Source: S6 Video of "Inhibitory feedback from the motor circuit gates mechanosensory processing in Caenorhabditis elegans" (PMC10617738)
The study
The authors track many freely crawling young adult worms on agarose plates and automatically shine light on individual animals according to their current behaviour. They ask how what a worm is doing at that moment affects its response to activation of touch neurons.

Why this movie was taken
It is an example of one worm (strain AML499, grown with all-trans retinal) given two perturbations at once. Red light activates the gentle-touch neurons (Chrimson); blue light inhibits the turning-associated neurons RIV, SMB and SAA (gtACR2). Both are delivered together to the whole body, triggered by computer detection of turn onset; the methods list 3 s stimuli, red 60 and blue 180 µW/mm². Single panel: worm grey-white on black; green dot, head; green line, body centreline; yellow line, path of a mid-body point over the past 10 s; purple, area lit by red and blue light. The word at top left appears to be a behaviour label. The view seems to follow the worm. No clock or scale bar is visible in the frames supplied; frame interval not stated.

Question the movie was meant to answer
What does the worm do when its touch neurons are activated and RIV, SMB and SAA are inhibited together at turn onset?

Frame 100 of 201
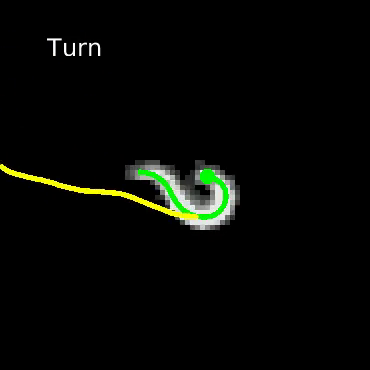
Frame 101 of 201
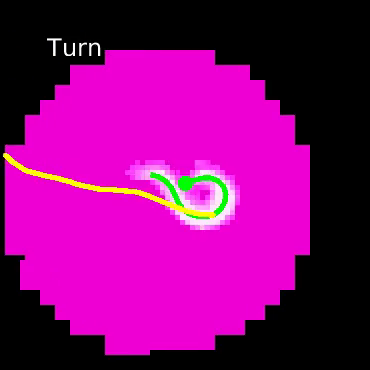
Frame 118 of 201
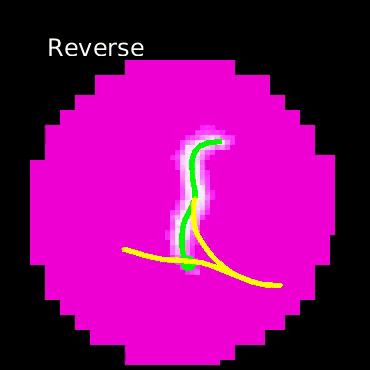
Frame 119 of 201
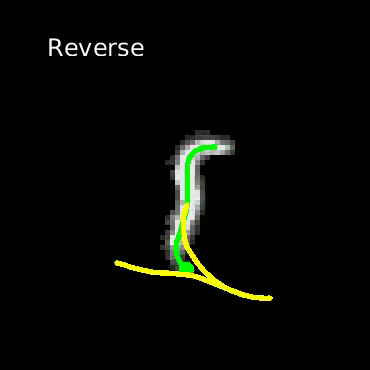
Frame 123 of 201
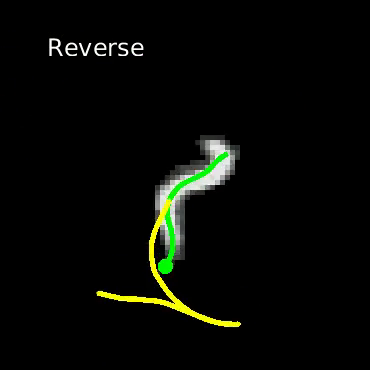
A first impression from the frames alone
The reorienting bend after the reversal is on the same body side as the interrupted turn. Seen: facing along its travel, the worm curls to its left in the aborted turn (98-103). The head hook late in the reversal is to the right (132-133). The deep bend that reorients it after the reversal (149-156) is to the left again. The notes compared that bend only with the late hook, not with the aborted turn. Inference: a side-specific turning command may have survived about 6-7 s of imposed reversal, so the worm in effect finished its turn later. Simpler options are a ventral bias common to most turns, or the alternation of the wave happening to put the next bend on that side.

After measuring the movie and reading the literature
Bend after reversal matches the aborted turn's side
In one worm whose leftward turn was cut short by a light-triggered reversal, the first deep bend afterwards was also to the left, but ordinary side-to-side alternation, perhaps with a bias to that side, could produce this without any stored unfinished turn.

The decisive test cannot be run here: ventral side is invisible, and the six movies hold only two aborted turns. What follows is one clear event in one worm.

The sides are as the first reader said. The traced centreline gives a left curl of up to 149° in the aborted turn (frame 97), a right hook of 109° late in the reversal (frame 133) and a left bend of 140° after it (frame 153). That last bend swings the body about 132° to the left and is deeper than all 11 other detected forward bends of this worm (smoothed 131° against 61-110°). So the bend is real, deep and on the same side.

That it is the interrupted turn being finished is not supported. In 5 of 6 transitions out of reversal across the movies, the new front bend is opposite to the last reversal bend. Here that rule alone gives left. S2 makes a deep turn after reversing from forward crawling, when no turn was owed.

Depth needs more, and a bias to one side is the simplest candidate. A further deep left bend at frame 189 (123°; body direction 42° to 116°) follows, which a command already discharged should not cause. Deep turns are mostly ventral (PMC5030097), and touch-evoked reversals usually end in a deep ventral bend (PMC3614513).

Several measurements go against this reading. Before the turn, left and right bends were alike. After a completed turn, bends are deeper on the turn side in S5 and S2 but not S3 (2 of 3). And S4, the other aborted turn, breaks alternation: its head stays left across the restart, on the aborted side, though the heading does not change. Thus side matches in 2 of 2 aborted turns and reorientation in 1 of 2; chance gives 2 of 2 at least one time in four. Bias is therefore plausible, not shown, and no mechanism was tested.

The claim also overstates the imposed reversal: light covers only 16 of its 36 frames. SAA was targeted for inhibition in that time, and the nearest paper, PMC11326294, reports that SAAV activity foretells turn side. It leaves as new only the pairing of an aborted turn with the later bend.

The source paper plots reversal probability (Fig 4, S7) and duration (Fig 3, S6); no treatment of turn side was found. I judge this most likely an ordinary reversal and turn (bias plus alternation about 70%, phase alone 20%), with a stored turn at about 7%.

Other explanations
Exclusive shares; bias plus alternation has about 70%.
1. Phase alone: alternation sets the side and the depth is chance. For: sufficient for the side in this worm. Against: 131° exceeds 11 of 11 other forward bends. About 20%.
2. A side-specific command persisted through the reversal (first reader's idea). For: same side in 2 of 2 aborted turns, including S4; unusually deep and reorienting in 1 of 2. Against: 2 of 2 is expected at least one time in four by chance, more with ventral bias; another deep left bend follows; RIV, SMB and SAA were targeted for inhibition for the first 16 reversal frames, and PMC11326294 reports that SAAV activity foretells turn side. Memory elsewhere is not excluded. About 7%.
3. Rebound after gtACR2 inhibition deepens the bend. For: light ends at frame 118. Against: the bend peaks about 35 frames later, after a deep right bend. About 2%.
4. Tracking or head-tail error. Against: checks. About 1%.

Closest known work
Nearest: PMC11326294 (opened, passages). Same: reversals end in a dorsal or ventral head bend, and SAAV activity during a reversal foretells which, better than head curvature alone. Differs: no comparison with an earlier interrupted turn in the passages read. Left as new: only the pairing of aborted-turn side with later bend side, seen in 1 worm clearly and 1 weakly.
PMC5030097 (opened, passages). Same: large turns are ventrally biased, which would give same-side repeats. Differs: uninterrupted turns.
PMC3614513 (opened, passages). Same: touch-evoked reversal usually followed by a deep ventral head bend. Differs: no aborted turn in the passages read.
PMC7338056 (opened, passages). Same: RIV and ventral-biased turns after reversals. Differs: no aborted turn in the passages read.
PMC10617738 (source, opened): reversal probability and duration only.

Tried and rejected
Second interrupted turn: S4 only; side matches, no reorientation, and it breaks the alternation rule. The S1 inset worm finishes its left turn without an evident reversal and later bends right, so it is no control. Bias throughout the main movie: not present before the turn. Bias after completed turns: 2 of 3 movies, not S3. Head-tail swap: not seen; centreline drift around 121-125 only. S4 traces flipped in some frames and were reoriented by continuity. Ventral side not assigned, as the vulva is not resolvable. Reversal head bends in frames 109-125 have gaps, so the number of half cycles is not claimed.

